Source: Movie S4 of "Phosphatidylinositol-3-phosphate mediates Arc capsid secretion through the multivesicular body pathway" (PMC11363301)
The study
Arc is a neuronal protein that can form virus-like capsids carrying RNA between cells. The authors express tagged Arc in cultured cells, mainly human HEK293T, and use live imaging, biochemistry and gene knockout to study where it goes inside the cell and how it leaves.

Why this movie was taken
It shows a live HEK293T cell in which RalA and RalB, two GTPases needed for multivesicular body formation and exocytosis, were both knocked out by CRISPR (DKO). A companion movie shows a wild-type cell. Magenta is HaloArc (Arc fused to HaloTag, labelled with 200 nM JF549 ligand); green is EGFP-2xFYVE, which binds the lipid PI3P, found mainly on endosomes. Single panel, two-colour HILO (inclined light-sheet) fluorescence microscopy. The printed clock runs from 0 to 99 s; about 500 distinct frames suggests roughly 0.2 s per image. The scale bar length is not given for this movie. The main text also cites Movie S4 beside wild-type data, but the caption says DKO; the frames carry no genotype label.

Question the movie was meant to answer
In a cell lacking RalA and RalB, how are HaloArc and the PI3P marker distributed relative to each other over time?

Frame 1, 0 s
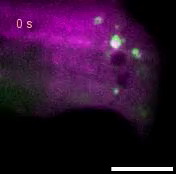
HaloArc in this HEK293T cell has two destinations to compare: the cytosol, where Arc is made, and endosomes. On endosomes, the kinase VPS34 normally makes PI3P, which recruits FYVE-domain proteins such as Hrs and then the ESCRT machinery. ESCRTs bud vesicles inward, producing multivesicular bodies that either fuse with lysosomes or release their vesicles as exosomes at the plasma membrane. In 4T1 breast cancer cells, depleting RalA or RalB cut both multivesicular body number and secreted vesicles by about 40% [PMC7822591], so the double knockout named in the caption tests whether Arc still associates with PI3P endosomes when that route is impaired.

At the start, most HaloArc is spread through the cytoplasm, unevenly, probably partly because cell thickness varies. Against this pool, several PI3P-positive endosomes cluster near the cell edge, and most carry HaloArc too. PI3P covers the whole of the largest one about equally, but Arc is concentrated on one side, leaving an Arc-poor cap where only PI3P stands out. It could be one endosome with domains or two touching organelles. A small vesicle with both markers sits just beyond the cap, a fainter spot touches the edge-facing flank, and a small Arc spot on the inner side lacks clear PI3P. Another endosome looks ring-like, while a neighbour nearer the edge and a faint pair in the pointed lower corner are mainly PI3P-marked. Two round compartments exclude HaloArc and lack a clear PI3P rim; they may be vacuoles or lipid droplets. One frame cannot show whether Arc lies on or inside these endosomes, or whether the overlap persists.

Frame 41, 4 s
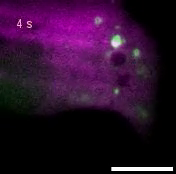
The PI3P endosomes near the cell edge mostly hold their places for these 4 s, so they are probably tethered or confined by crowded cytoplasm rather than being hauled along microtubules. HaloArc stays with them: on the largest, Arc keeps to one side of a body that is PI3P-positive throughout, and the cap stays Arc-poor. That makes a chance passing of two organelles less likely, but a nearly stationary structure cannot show whether this is one endosome or two docked ones.

The ring-like endosome still has a dimmer centre, clearest in Arc, which hints that some Arc lies at its limiting membrane, though at this size Arc inside cannot be excluded. The endosome nearer the edge changes most: it starts with a smaller companion on its outer side and ends as a single compact oval. The two may have fused, or simply rotated or shifted in depth. The Arc-excluding compartments and the cytosolic Arc pool show no clear change, and no endosome visibly releases its contents.

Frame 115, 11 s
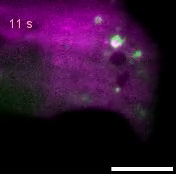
The largest endosome keeps its Arc while it turns slightly. PI3P still covers its whole body; from about 5 s the Arc-poor part curves along the side facing the cell edge and ends in a small outward point, with the Arc-rich region nestled against it. The point is where a faint spot already touched the flank at 0 s, so it is more likely that small PI3P vesicle, or a short tubule, than a new outgrowth. The vesicle beyond the cap comes a little closer and its PI3P and Arc dim together, as expected for movement in depth. None of this tells whether Arc lies inside the PI3P membrane or on it.

The endosome nearer the edge narrows, becomes lobed and ends tilted, barely travelling. Its compact oval at 4 s was therefore a passing shape, which weakens the fusion reading. The small endosome beside the lower Arc-excluding compartment dims around 7–8 s and then recovers, more likely by bobbing in depth than by losing and regaining PI3P. The cytosolic Arc pool only flickers, and no endosome visibly discharges Arc.

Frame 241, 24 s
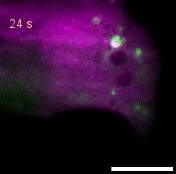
HaloArc stays with its PI3P endosomes for another 13 s, so the association outlasts passing contact. The largest endosome again has an Arc-poor cap above its Arc-rich side, so the curved contour at 11 s was temporary. Its outward point becomes a faint body beside it by about 22 s. That favours a docked vesicle or a tubule with a thin neck; scission cannot be claimed.

The ring-like endosome shows a clearer dark centre, best near 18–20 s and sharper in Arc than in PI3P. Arc therefore seems enriched at or near the limiting membrane here, with no sign of a filled lumen, though a thin optical view limits this.

The small endosome beside the lower Arc-excluding compartment, which carries both markers, creeps away by up to its own width, too slowly for sustained motor-driven transport. That compartment looks rounder, probably as its focus shifts. A small vesicle with both markers shows on the edge-facing side of the upper compartment from about 12 to 17 s and then is lost, probably passing through focus. The small Arc spot on the inner side of the largest endosome stays and still lacks clear PI3P, so some Arc clusters may lie outside PI3P membranes.

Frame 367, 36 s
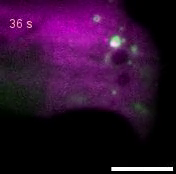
HaloArc stays with its PI3P endosomes while the organelles jostle in confined space. The mainly PI3P-marked endosome near the edge moves inward until 28 s, then partly rebounds and becomes dimmer, broader and sometimes ring-like. At 36 s its two signals look more balanced, mainly because PI3P signal has fallen. Rotation or a shift out of focus could explain this; PI3P turnover is possible, but Arc recruitment is not shown.

The small endosome beside the lower Arc-excluding compartment swings outward and returns by 36 s, so its earlier creep now looks like confined wobbling. The small vesicle glimpsed around 12–17 s on the edge-facing side of the upper compartment is back from about 28 s and remains, carrying both PI3P and Arc. Its return to nearly the same place favours movement in depth over separation from the edge endosome's companion.

The largest endosome keeps its Arc-rich side, Arc-poor cap and faint neighbour. Its adjacent Arc spot also persists, strengthening the case for an Arc cluster with little PI3P. No exocytosis is visible.

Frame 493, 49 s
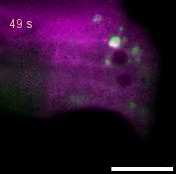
HaloArc and PI3P stay together on the largest endosome while smaller endosomes pass in and out of the thin optical section. On the largest, the Arc-poor cap and Arc-rich side now meet at a sharper, nearly straight border. That suits either two tightly docked organelles or one endosome with stable domains. The adjacent Arc spot persists, clearest near 38–41 s, still with little PI3P.

The small endosome beneath the lower Arc-excluding compartment vanishes at 40 s, returns at 42 s and is lost again by 45 s. Its quick return favours movement in depth; the final loss is not evidence of exocytosis. The edge endosome becomes PI3P-dominated again from about 42 s, so its earlier PI3P dip was probably rotation or focus rather than lasting turnover.

The ring-like endosome loses its clear centre after 42 s and looks irregular, through tilt or deformation. On the inner side of the upper compartment, an elongated haze that had been present since about 10 s slides down along the compartment and resolves into a compact spot by 47–49 s, with PI3P and Arc rising together. That favours an Arc-carrying endosome rounding up or coming into focus.

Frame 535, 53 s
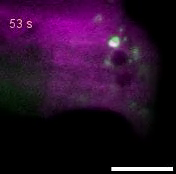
The largest endosome turns slightly in place, carrying its PI3P cap and Arc-rich region together. Their border is nearly level at 49 s but slanted by 51–53 s, with the cap swung toward the cell edge. Two freely moving organelles would be expected to slide apart, so the two parts are probably mechanically joined, either as domains of one endosome or as a tightly docked pair. The faint neighbour on the edge-facing side is now a distinct PI3P spot across a narrow gap, which makes a separate vesicle more likely, though a thin tubule could go unseen. The adjacent Arc spot is hard to distinguish by 53 s, so its persistence is now uncertain.

The ring-like endosome regains a dark centre within an open ring, so its earlier irregular shape was probably tilt, not lasting collapse. The edge endosome loosens into a dim, elongated group, while the compact spot on the inner side of the upper Arc-excluding compartment blurs from about 52 s. The lower compartment's outline also softens, so movement in depth is likelier than PI3P loss or exocytosis.

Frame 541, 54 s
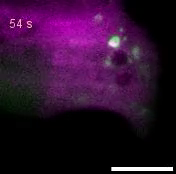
The PI3P endosomes keep their HaloArc and stay in place over this single second, with only small changes in shape. On the largest, the border between PI3P cap and Arc-rich region keeps its slant, so the turn seen by 53 s has paused rather than continued. That suits a coupled structure held by its surroundings, but still does not separate one endosome with domains from a docked pair. The PI3P spot across the narrow gap persists, slightly fainter.

The ring-like endosome loses its dark centre again, and the edge endosome gathers from a loose group into a dim oval. Both have switched between these appearances before, so tilt or movement in depth is likelier than Arc filling a lumen or endosomes fusing. The lower Arc-excluding compartment regains a rounder outline, which fits its earlier softening being a focus change. The cytosolic Arc pool changes no more than its usual flicker, and no endosome visibly releases Arc.

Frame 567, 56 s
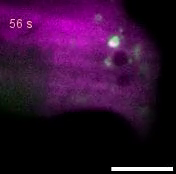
HaloArc stays on the PI3P endosomes for these 2 s, while their movement remains local. The largest endosome keeps its Arc-poor cap, Arc-rich side and slanted border, so the pause seen at 54 s continues. The PI3P spot on its edge-facing flank dims and swings along the endosome's surface, toward the vesicle that has sat beyond the cap since 0 s. That vesicle keeps both PI3P and Arc. The moving spot has probably shifted round the endosome and in depth; fusion or loss of PI3P cannot be shown.

The ring-like endosome shows its dark centre again near 54–55 s, less clearly by 56 s, another reversal that argues against lasting collapse or filling with Arc. The spot on the inner side of the upper Arc-excluding compartment sharpens again, as the edge endosome dims and stretches out. Opposite changes in neighbouring organelles suggest they are moving independently in depth, not that the whole cell is shifting focus. The lower compartment becomes irregular, then darker and more compact, so its outline is still not stable. The cytosolic Arc pool only flickers.

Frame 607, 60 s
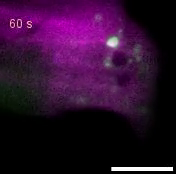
HaloArc stays with the largest PI3P endosome, and a separate Arc cluster reappears beside it. This small spot, on the endosome's inner side, returns from about 57 s, is clearest near 58–60 s and again lacks obvious PI3P. Its fading by 53 s was therefore probably movement in depth rather than dispersal. It could be an Arc assembly in the cytosol or Arc on a membrane without PI3P; these markers cannot tell.

On the largest endosome, the cap and Arc-rich side still differ at 58 s, but their border softens by 60 s as the outline broadens. Tilting that overlays the two regions is likelier than their contents mixing within 2 s. The flank spot that was swinging upward at 56 s now lies between the cap and the dual-marked vesicle beyond it, so by 58–60 s a faint PI3P bridge joins the three. Vesicles lining up explain this at least as well as a new tubule.

The spot on the inner side of the upper Arc-excluding compartment lengthens along that compartment, then shows a bright lower part and a fainter upper one. The edge endosome, stretched at 58 s, ends as two faint lobes. Either could be a deforming endosome or touching vesicles; fission is not shown, nor is exocytosis.

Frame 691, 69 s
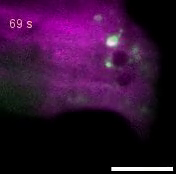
A second PI3P endosome rich in Arc comes up strongly beside the upper Arc-excluding compartment. From about 62 to 66 s its lower part brightens by about half in both PI3P and Arc, while the fainter upper part fades, leaving one compact bright spot. Both markers rising together within seconds, at a place already marked, favours refocusing or rounding up over new PI3P synthesis or Arc recruitment.

The largest endosome shows its two regions again: the border blurred at 60 s is back from about 64 s, supporting tilt rather than mixing. The bridge from its cap becomes a continuous fine strand by 67–69 s. Its end spot is the vesicle that has lain beyond the cap since 0 s and carries Arc as well as PI3P, and its middle lies where the flank spot swung by 58–60 s. Two small vesicles lined up beside the endosome therefore explain it simply; a PI3P tubule linking them remains possible. The strand itself shows only weak Arc.

Near the concave cell margin, a punctum with both markers shows at 61–66 s and then fades. The ring-like endosome looks nearly filled at 69 s, as in earlier reversible tilts. The separate Arc spot fades after 62 s and is only faintly suggested later. No endosome visibly releases Arc.

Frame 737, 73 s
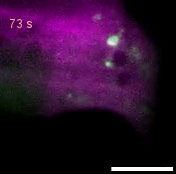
HaloArc and PI3P stay together on the largest endosome, and its strand now lasts another 4 s. The Arc-poor cap keeps its border with the Arc-rich side, while the strand thins around 71–72 s with a gap reopening before its end spot, then fills in again by 73–74 s. The end spot keeps both PI3P and Arc throughout. A link that weakens and returns suits a small vesicle shifting between the cap and the outer vesicle, though a flexible tubule could look the same. No bright Arc moves out along it and no scission is seen.

The punctum near the concave cell margin, seen at 61–66 s, sharpens again from about 70 s beside a diffuse PI3P haze, away from the main cluster. It carries both markers, and its return makes an endosome moving in and out of the optical section likelier than one forming within seconds.

The ring-like endosome turns irregular and dimmer, and the edge endosome stays diffuse, both within their earlier range. The spot on the inner side of the upper Arc-excluding compartment elongates briefly, then becomes compact again. No exocytosis is visible.

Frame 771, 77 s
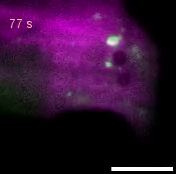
The largest PI3P endosome keeps its Arc while the strand beside it comes apart. PI3P still reaches the outer spot around 74–75 s, but by 77 s the PI3P near the cap is a short, thick stub, with a gap before the outer vesicle. The stub is where the small flank spot is next resolved, at 75–76 s, so it is probably that vesicle pressed against the cap; a tubule pulling back or tilting out of the optical section would look similar. The outer vesicle dims in PI3P by about a third and begins to edge away, still carrying Arc. Because it was a separate spot from the start, its parting is no evidence of scission. The endosome body flattens and its border with the cap becomes nearly level, while the bright Arc stays on the side opposite the stub.

The punctum near the concave margin persists with both markers, shifting only slightly, so it is a real, confined structure rather than flicker. A faint new speck becomes visible between the two Arc-excluding compartments, probably a small vesicle entering focus, as the lower compartment's outline rounds up again. The ring-like endosome dims further without a clear ring. The cytosolic Arc pool only flickers, and no exocytosis is visible.

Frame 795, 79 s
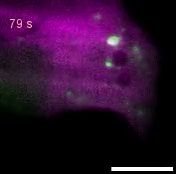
The largest PI3P endosome keeps its Arc as a compact body, with the Arc-poor cap still along its edge-facing side and PI3P about equal over both parts. The stub beside the cap merges into the endosome's outline by 79 s, which a small vesicle passing above or below it would explain, as would a retracting tubule. The outer vesicle remains across the gap, faint, and still carries Arc along with PI3P. It has carried both since the start, so it gives no evidence of a carrier newly leaving with Arc.

The edge endosome condenses from a diffuse haze into a small spot with a faint tail, and a weak PI3P punctum sharpens in the pointed lower corner of the cell, where a mainly PI3P-marked pair had been visible for roughly the first 55 s. Both probably come into focus, since fresh PI3P synthesis is not needed to explain changes this small. A faint punctum with both markers also becomes clear beside the Arc-poor region. The speck between the two Arc-excluding compartments fades to a faint streak, as expected for a small vesicle drifting in depth. The cytosolic Arc pool only flickers, and no exocytosis is visible.

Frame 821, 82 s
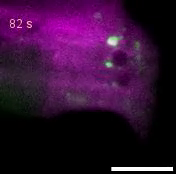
The largest endosome keeps its HaloArc and again has a small PI3P projection. From about 80 s a point emerges at the edge-facing end of the cap, and by 82 s it is a short strand ending in a small pale spot, with the fainter outer vesicle still beyond it. The spot that merged with the outline at 79 s is thus back, on its way toward the flank it occupied before 56 s. A vesicle tethered to the endosome and moving round it explains this sequence well, though a tubule swinging in and out of the optical section is still possible. The outer vesicle drifts further away. The bright Arc stays in the endosome body.

Beside the lower Arc-excluding compartment, a faint spot becomes visible by 82 s, near where the small endosome was lost at 45 s. It may be the same endosome, which would fit movement in depth rather than exocytosis. The weak punctum in the pointed corner fades, and the one near the concave margin blurs into its haze. The edge endosome spreads out, then ends as a small PI3P-rich spot above a faint haze. No exocytosis is visible.

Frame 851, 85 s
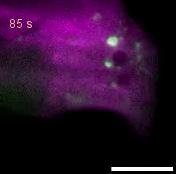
The largest PI3P endosome keeps its HaloArc while its projection recedes again. The spot still adjoins the cap at 83 s, but by 85 s it is a faint patch moving out beside a rounder body. PI3P remains even over that body and the cap is still Arc-poor, so it is the small neighbour, not the endosome's own PI3P, that changes. The outer vesicle has now moved off by nearly a third of the endosome's width from its 79 s place, which argues that it is not held to the endosome by a fixed tubule.

The spot beside the lower Arc-excluding compartment stays visible throughout, so it is a real, confined vesicle, though its identity with the endosome lost at 45 s remains a guess. The edge endosome shifts between separate spots and a loose, elongated group, too reversibly to call fission. The ring-like endosome gathers into a small pale spot near 84 s, then looks irregular, probably through tilt. The small patch beside the Arc-poor region holds its place and carries PI3P as well as Arc, so it is probably another small endosome rather than a concentration of soluble Arc. The rest of the cytosolic Arc pool only flickers, and no exocytosis is visible.

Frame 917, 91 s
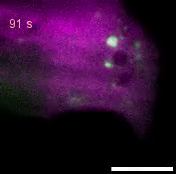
The largest PI3P endosome still carries concentrated HaloArc, but its Arc now weakens and evens out. Between 85 and 91 s its peak Arc above the surroundings falls by about 15%, and the contrast between cap and Arc-rich side drops by half or more, while PI3P brightness and cytosolic Arc hold steady. Turning of the Arc-rich region out of the optical section, loss of Arc, or bleaching of Arc that exchanges slowly with the cytosol could each explain this; no released Arc is seen.

The projection does not re-form. The flank spot stays faint for several seconds, then is distinct across a gap at 91 s, and it now shows little Arc. It has returned near its place before 56 s, which fits a tethered vesicle better than a tubule. The outer vesicle stays separate beyond it.

The ring-like endosome fades further from about 88 s, while the haze near the concave margin gathers by 91 s. Such opposite changes fit organelles drifting in depth independently. The edge endosome ends as a PI3P-rich spot above a paler one, repeating an earlier arrangement. The small punctum beside the Arc-poor region persists with both markers, which supports an endosome. No exocytosis is visible.

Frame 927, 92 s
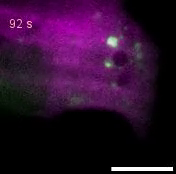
HaloArc stays on the largest PI3P endosome over this second, and the separate Arc cluster on its inner side becomes distinct again. Faint at 91 s, this small spot is clear through 92 s in the same place as at 58–60 s, still without obvious PI3P. Its return to one position suggests a cluster held near the endosome that drifts in depth, rather than one that disperses and reassembles. Whether it is a cytosolic Arc assembly or Arc on a membrane lacking PI3P remains unknown.

On the opposite side, the faint adjacent spot keeps its place near the endosome, which again fits tethering or an unseen neck rather than a departing carrier. The edge endosome's two spots blend into one elongated, dimmer group, a reversible arrangement seen before, so fusion is not shown. The punctum near the concave margin spreads back into haze, probably by shifting focus. No exocytosis is visible.

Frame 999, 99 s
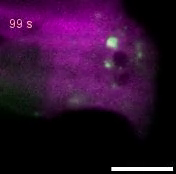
HaloArc remains on the largest PI3P endosome to the end, so this association lasts the full 99 s without visible exocytosis, but the amount is not constant. By 96–99 s its Arc above the surroundings is about 40% below the level it held through most of the first 50 s, whereas its PI3P is only about 10% lower and cytosolic Arc is unchanged. The Arc-rich endosome beside the upper Arc-excluding compartment dims in Arc only slightly from 66 s on, so uniform bleaching alone is an unlikely cause. Rotation out of the thin section, or gradual loss of Arc from this endosome, remains open.

What is left of the asymmetry is weak and turned: the less Arc-marked part lies on the upper, edge-facing side, over a body evenly covered by PI3P. The separate Arc cluster stays beside it, and the flank spot fades without visibly leaving.

A PI3P punctum at the lower cell margin flickers from about 93 s and is clear by 98–99 s with faint Arc, and the speck between the two Arc-excluding compartments returns. Both probably enter focus.

If this is the double knockout, RalA and RalB are not strictly required for Arc to associate with PI3P endosomes. Whether the knockout reduces Arc entry into their lumen, or its release, needs quantitative wild-type comparison and biochemistry.

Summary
HaloArc in this cell occupies two pools: a broad cytosolic pool and a concentrated pool on most of the visible PI3P-positive endosomes. PI3P normally recruits FYVE proteins and ESCRTs, which build multivesicular bodies; in 4T1 cells, depleting RalA or RalB lowered both multivesicular body number and vesicle secretion by about 40% [PMC7822591].

From 0 to 99 s the largest endosome kept both markers. PI3P covered all of it about equally, while Arc was concentrated on one side, leaving an Arc-poor cap. The border between them was sharp at 49 s, blurred at 60 s, visible again by 64 s and weak after about 90 s. Its Arc fell by about 40% from its early level by the end, with PI3P only about 10% lower. A ring-like endosome had a dark centre, sharpest in Arc near 18–20 s and 36–42 s; it later dimmed and drifted slowly away from the cluster. Two small PI3P spots lay beside the largest endosome from the start; when one swung into line between the cap and the other, they formed a strand, from about 58 s and most continuous near 68 s.

Other endosomes mostly jostled locally or drifted in depth. A spot beside the upper Arc-excluding compartment became compact by 49 s and brightened by about half in both markers at 62–66 s, then stayed. No endosome visibly fused with the plasma membrane, and the cytosolic pool showed no depletion.

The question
The movie answers partly. HaloArc and PI3P overlap persistently on several endosomes, while most Arc stays cytosolic. The largest shows this at 0, 49, 60, 82 and 99 s, and the endosome beside the upper compartment from about 49 s. Small vesicles near the largest endosome, near the concave margin and beside the Arc-poor region also carry both. The overlap is incomplete: the cap is Arc-poor, some endosomes are mainly PI3P-marked, and a small Arc spot lacks obvious PI3P. The ring suggests Arc at or near the limiting membrane, but cannot exclude Arc in the lumen. If the caption's genotype is right, Arc can associate with PI3P endosomes without RalA and RalB. The companion wild-type movie also shows local Arc at its PI3P puncta, so the association looks similar in kind. One cell of each, with unknown display scaling, cannot show whether the knockout changes Arc's loading or release.

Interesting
First, Arc is confined to one side of a structure that is PI3P-positive throughout, and it declines late while PI3P and cytosolic Arc barely change. This could be one endosome with an Arc domain or two docked PI3P organelles, and the decline could be loss, rotation in depth or bleaching of slowly exchanging Arc. I am confident of the asymmetry and the fall in signal, but not of their cause. Correlative electron microscopy with Hrs and CD63 could resolve the structure, and photobleaching recovery with volumetric imaging could test the decline.

Second, the strand that looks like a sorting tubule probably arises when two small vesicles line up beside the endosome. The outer one was separate at 0 s, carries Arc as well as PI3P, and ends farther away. My confidence is moderate, because a thin tubule could go unseen. Fast volumetric imaging with SNX1 or a retromer marker would test it.

Third, two rounded compartments exclude Arc, and a bright endosome with both markers stays beside the upper one. This could be an endosome contacting a lipid droplet, or one docked to a vacuole. The proximity is clear, but contact and identity are uncertain. A neutral-lipid dye, LAMP1 and a fluid-phase tracer would identify the compartments, while three-dimensional tracking would test whether the pair moves together.

